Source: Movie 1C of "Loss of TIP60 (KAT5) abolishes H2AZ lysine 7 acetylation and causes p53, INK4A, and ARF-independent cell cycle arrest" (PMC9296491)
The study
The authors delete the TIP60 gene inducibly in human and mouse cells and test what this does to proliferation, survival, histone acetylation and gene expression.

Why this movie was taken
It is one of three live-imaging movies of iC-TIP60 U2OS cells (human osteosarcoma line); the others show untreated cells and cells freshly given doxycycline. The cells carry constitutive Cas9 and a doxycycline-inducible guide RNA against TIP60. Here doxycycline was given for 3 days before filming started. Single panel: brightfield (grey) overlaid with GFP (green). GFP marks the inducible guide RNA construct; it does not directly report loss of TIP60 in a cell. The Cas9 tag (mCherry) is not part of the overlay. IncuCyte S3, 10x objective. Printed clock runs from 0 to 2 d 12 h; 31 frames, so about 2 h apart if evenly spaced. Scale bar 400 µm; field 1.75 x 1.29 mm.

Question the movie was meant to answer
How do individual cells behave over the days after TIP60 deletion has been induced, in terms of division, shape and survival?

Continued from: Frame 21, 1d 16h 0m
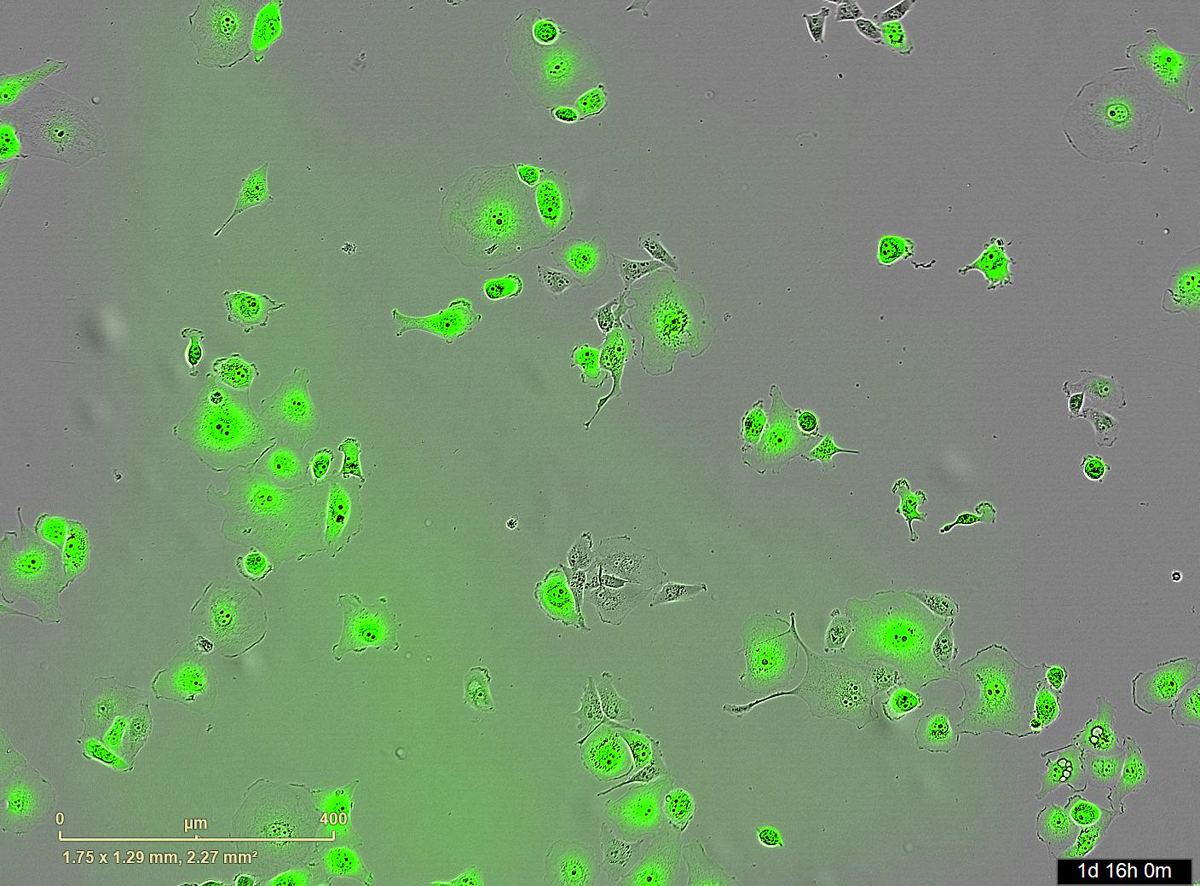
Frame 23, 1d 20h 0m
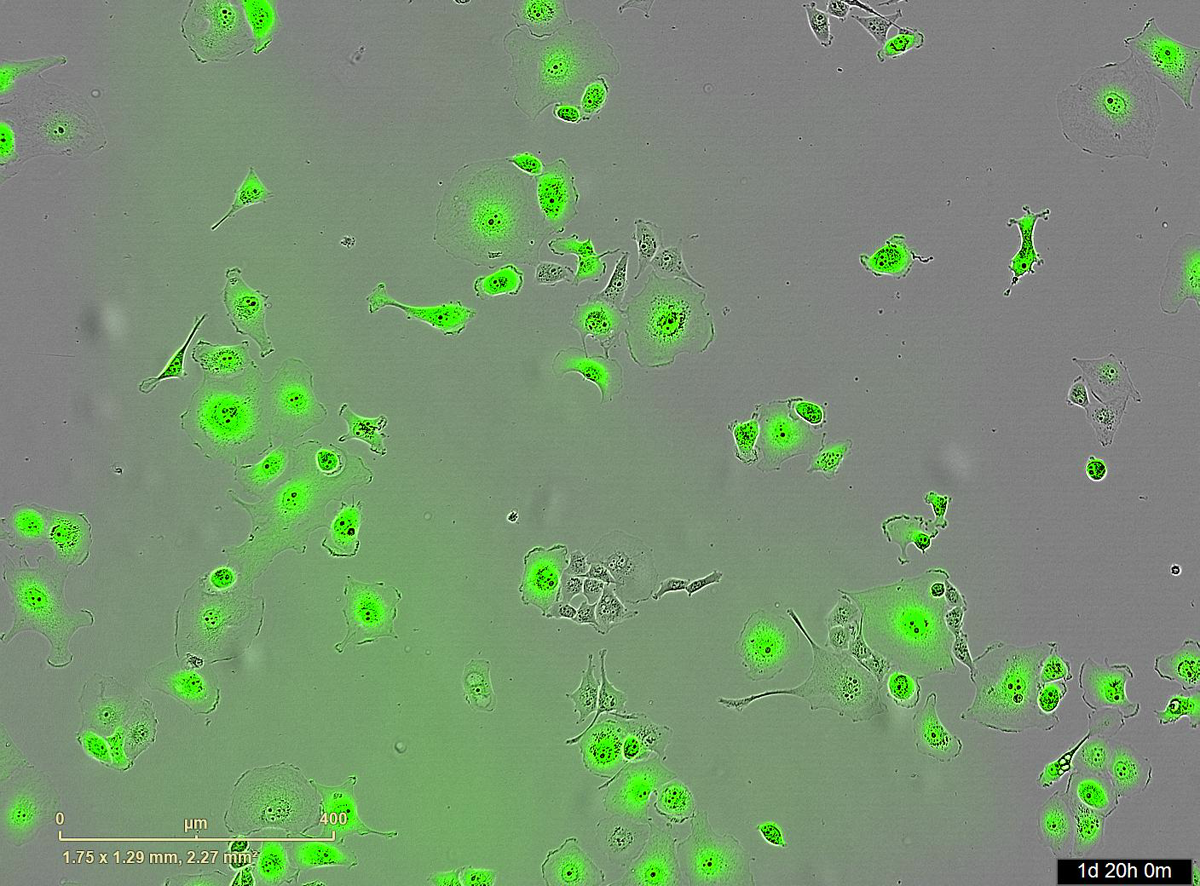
The GFP-faint cells in the middle of the field enter a second, clustered wave of mitosis, so their pause from 34 to 40 h now looks like a shared interphase rather than slowed cycling. The six beside the GFP-bright cell become about ten by 44 h, and the one that had wandered off is now a pair. Around the broad GFP-positive cell at the lower right, one faint neighbour is round and another is two compact bodies at 42 h. By 44 h, small spread daughters line both sides of the broad cell. A GFP-bright cell in the upper-central group also divides: flat at 40 h, it is two compact bright bodies at 42 h and two spreading, still-touching cells at 44 h.

Roughly 10–16 h separates the waves around the central bright cell, and about 16 h those beside the lower-right broad cell. In the companion film of untreated cells, similarly small cells multiply at least eightfold in 60 h, doubling in 20 h or less. The faint cells therefore cycle about as fast as untreated ones, or somewhat faster, as expected if they escaped editing.

Their broad neighbours stay single, attached and undivided, so the faint cells are gaining share. Vacuoles remain obvious in one cell, now elongated, and no death is clear.

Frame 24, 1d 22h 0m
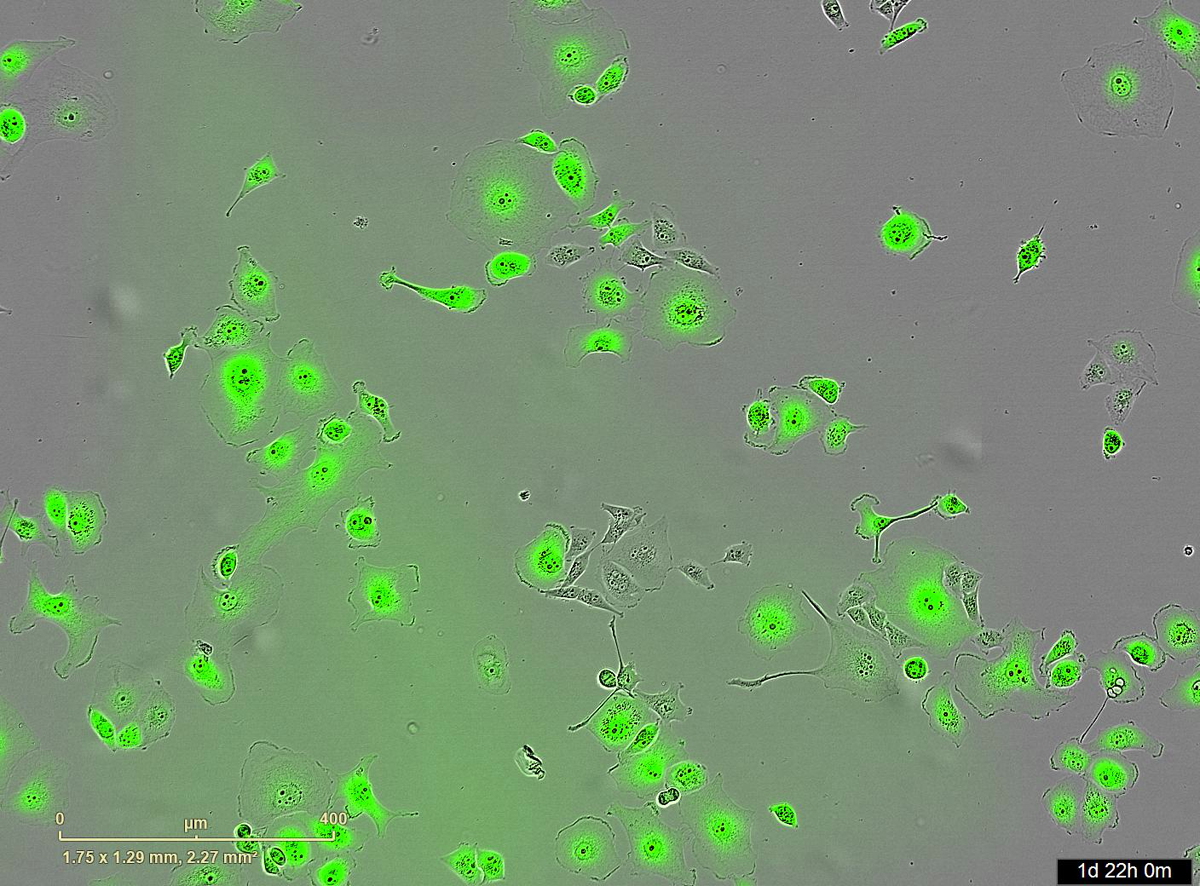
The second wave of faint-cell divisions gives way to spreading and dispersal. The daughters packed beside the GFP-bright cell in the middle of the field flatten, lengthen and fan out, and the nearby pair crawls apart. They have re-formed adhesions and probably re-entered interphase, so the clone now gains area as well as number.

Other cells are still dividing. One faint cell near the bottom centre rounds up beside a long-armed neighbour, with a band across it that is probably aligned chromosomes, and two smooth compact bodies just below look like a late division. In the upper-central group, the two bright daughters of the division at 42 h part into touching spindle cells, so a GFP-bright cell has completed mitosis and re-spread.

The vacuolated cell in the lower-right cluster shifts its body and trails a long, thin tail, probably because its rear stays anchored. It is still attached and remodelling despite apparent stress. The broad cells remain intact and undivided.

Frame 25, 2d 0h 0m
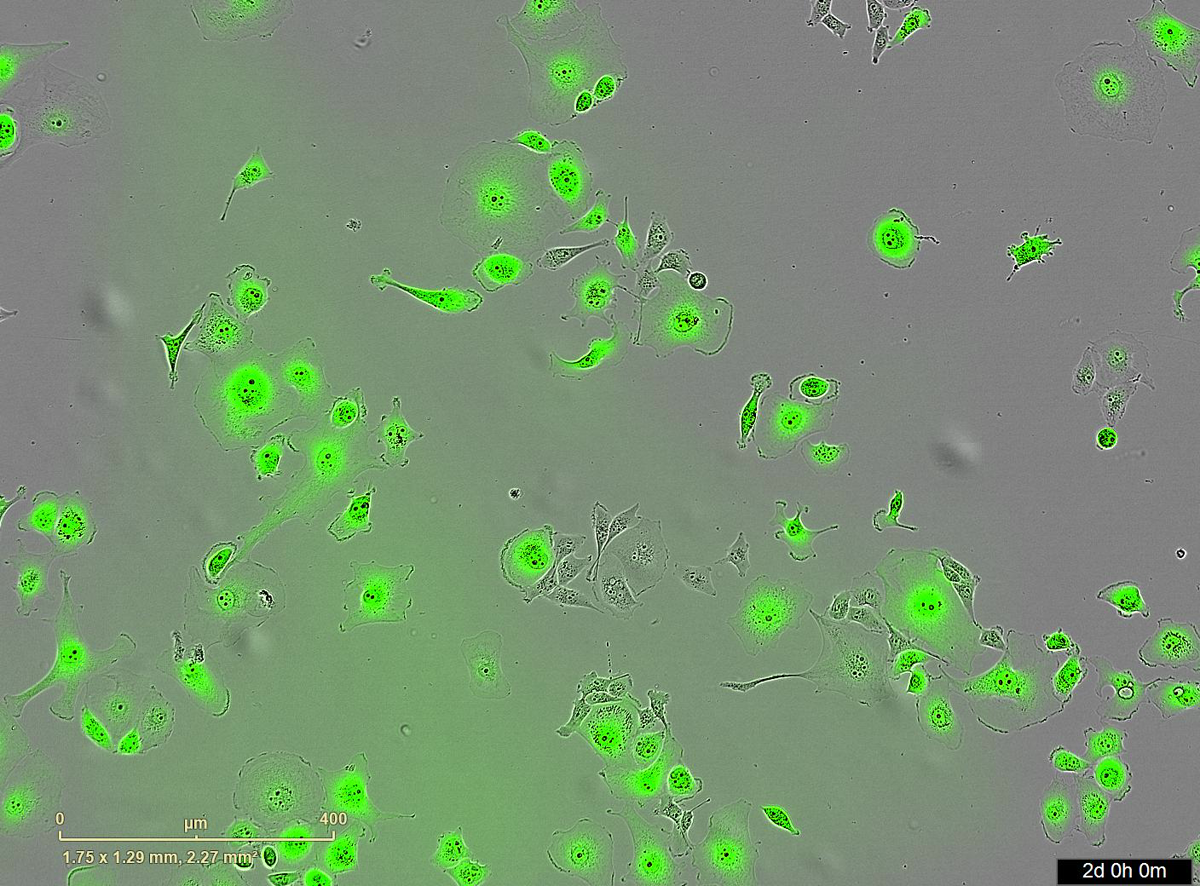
The late wave of faint-cell mitosis is finishing, and the open cases near the bottom centre now favour division over death. The round cell has been replaced by small, textured cells crowding the margin of the broad GFP-positive cell there, and the two compact bodies below have spread as a faint pair. The long-armed neighbour is no longer distinct and may have divided too. A small faint cell in the upper-central group has newly rounded, probably for mitosis.

Cycling is not limited to faint cells. Beside the large lower-right cell, a round GFP-bright cell is now two adjoining bright cells, most likely daughters. GFP-bright cells can therefore still divide late, though their TIP60 status remains unknown.

The vacuolated cell has retracted its long tail and shows fewer vacuoles, so its stress is partly reversible. Dark debris appears on or in a broad cell at the left, perhaps captured from a dead cell, while that cell stays spread. Broad cells still do not visibly divide.

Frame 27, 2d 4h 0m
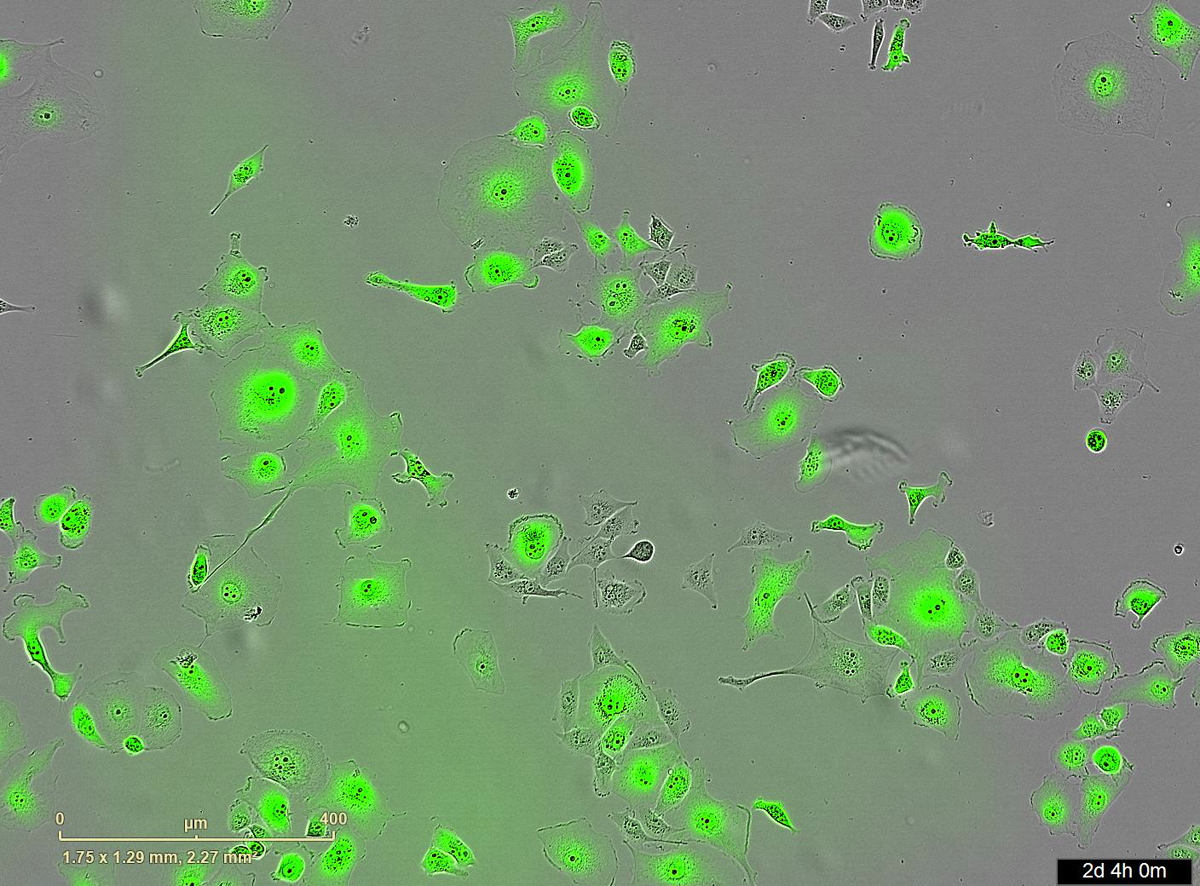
Division continues in both faint and bright cells while the broad cells stay in interphase. In the upper-central group, an elongated faint cell rounds at 50 h and is a compact pair by 52 h, a typical mitotic course. The cell already round there re-spreads, probably as daughters. Beside the central GFP-bright cell, a broad faint cell is newly round, so mitosis is likely but unproven. In the lower-right cluster, a GFP-bright cell rounds at 50 h and two small bright cells lie there at 52 h, further evidence that construct-expressing cells can still cycle.

A large GFP-positive cell at the left shifts its body forward while its wide rear narrows by 50 h into a thin tail about 100 µm long, still anchored at 52 h. Protrusion continues, but rear adhesions release slowly.

The lower-right cell's vacuole is no longer evident, supporting reversible stress. One bright cell at the right stays round for all four hours, too long for typical mitosis; arrest, poor attachment or death are open. No new death is clear.

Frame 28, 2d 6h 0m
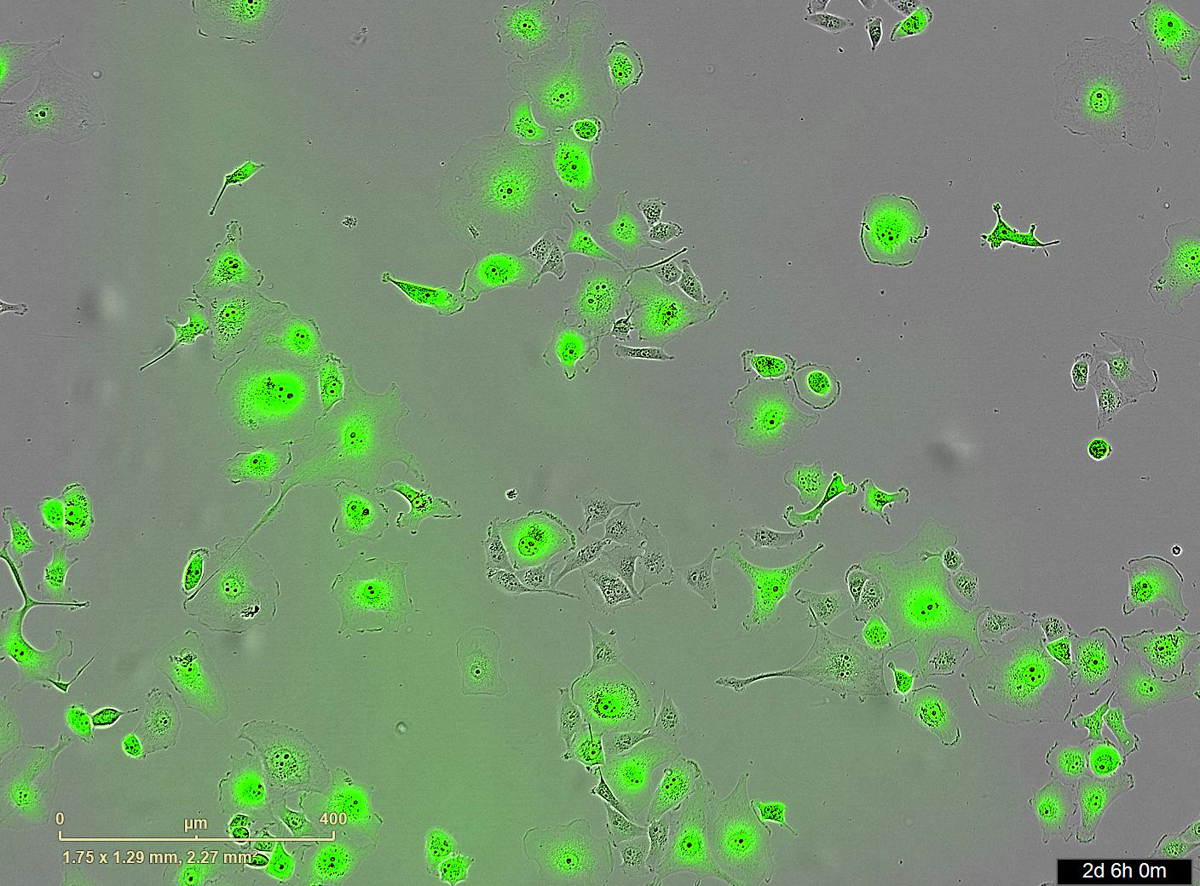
Faint cells are still adding to their number while GFP-bright cells mostly remodel, so the gap between the two groups keeps widening. The round faint cell beside the central GFP-bright cell has gone, and two spread neighbours fill its place, so the suspected mitosis probably completed within two hours. In the upper-central group, a compact faint cell at the edge is now a pair, likely daughters, although a neighbour could have crawled in.

The isolated GFP-bright cell to the right widens from about 75 to 95 µm without dividing, and another bright cell changes from a wedge to a disc ringed by lamella. Both spread evenly, showing active actin protrusion without a dominant front. At the left edge, a bright cell instead draws its broad front into thin arms, probably because old adhesions hold as the body contracts. The nearby 100 µm tail also remains anchored.

The persistently round bright cell has now stayed round for six hours, making ordinary mitosis less likely, but it has not fragmented.

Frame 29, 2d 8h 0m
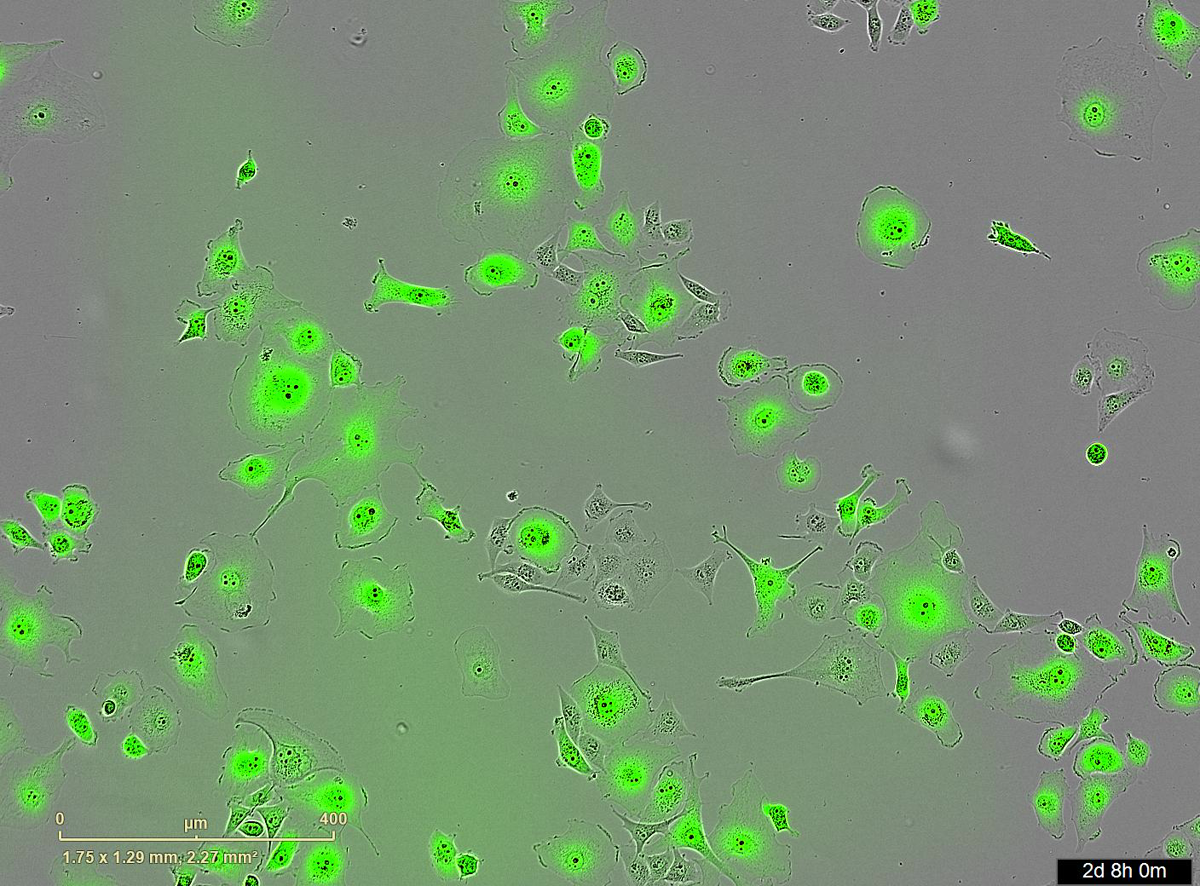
Rear release and repolarisation dominate this interval, so adhesion turnover still works in GFP-bright cells. The long tail of the large cell at the left shortens by roughly half, and the bright cell at the left edge has withdrawn its thin arms and regained a ruffled margin. Held rears were therefore slow to detach rather than permanently stuck. Above the broad lower-right cell, two bright cells come alongside each other with their arms pointing the same way, and a spread cell at the far right extends to a small refractile body and makes contact with it, perhaps the start of uptake.

Division is less clear. One bright cell below the upper-central group looks split into two lobes, but only one lobe has a nucleus and a thin process crosses the join, so this is probably one cell overlain by a neighbour's arm. Just above it, the binucleate cell still holds both nuclei and has not divided again. A bright wedge beside the broad lower-right cell has rounded, with mitosis or retraction open. Just below, a rounded bright cell lengthens again, apparently without splitting.

The isolated round cell is unchanged after eight hours, and no new death is evident.

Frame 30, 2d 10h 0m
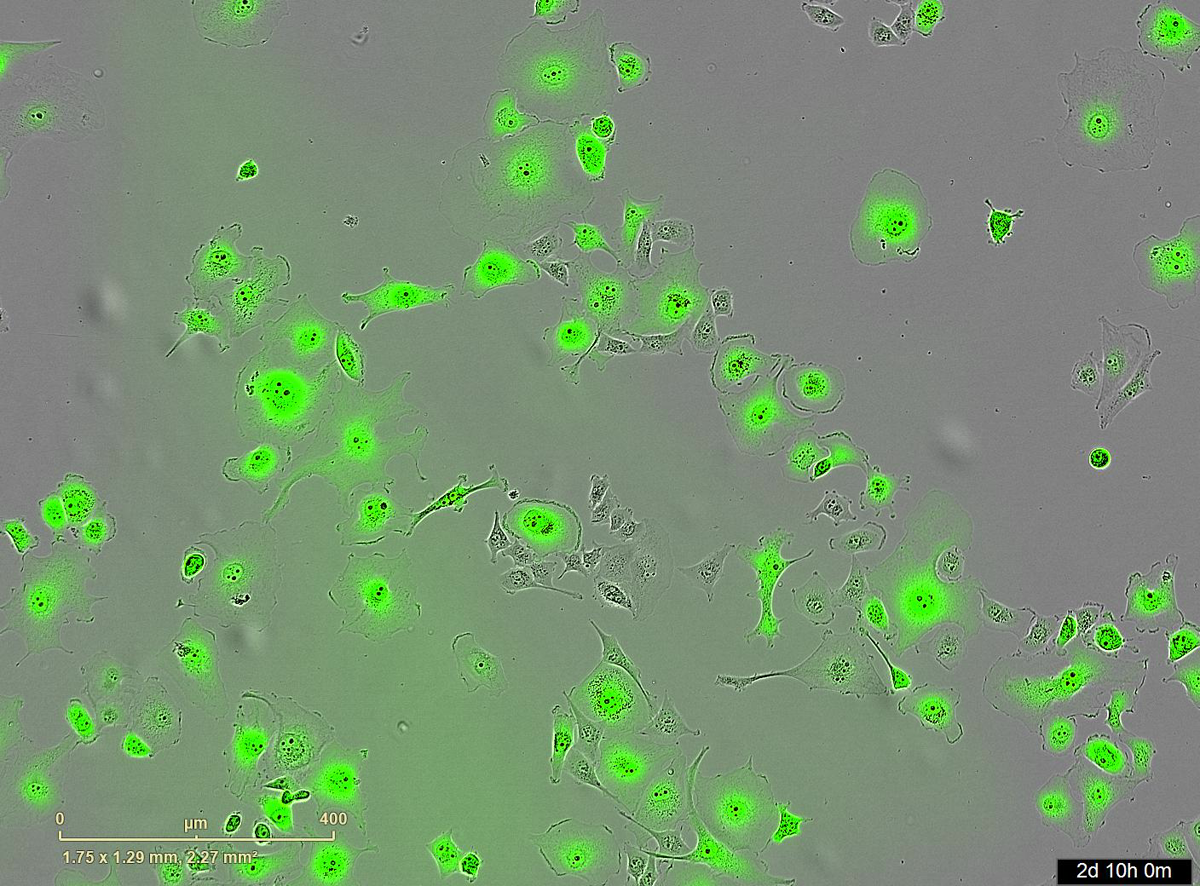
The faint clone beside the central GFP-bright cell appears to be dividing again. Two cells, one of them long-armed, are replaced by a chain of about four small, compact ones, and more small cells crowd below. This is roughly 14–16 h after the 42–44 h wave, which supports a brisk, partly synchronised cycle, although crowding hides exact parentage. The GFP-bright cell among them stays undivided.

GFP-bright cells mainly remodel. The rounded wedge beside the broad lower-right cell reopens as a single spindle, so it had probably retracted rather than entered mitosis. The two-lobed bright cell below the upper-central group is a single rounded cell again as the crossing process slides off its body. Another bright cell contracts to a small body trailing a thin, anchored process, and the two parallel bright cells part.

At the far right, the refractile body moves with the cell that touched it, so it has been captured, though engulfment is unproven. The isolated round cell is unchanged after ten hours.

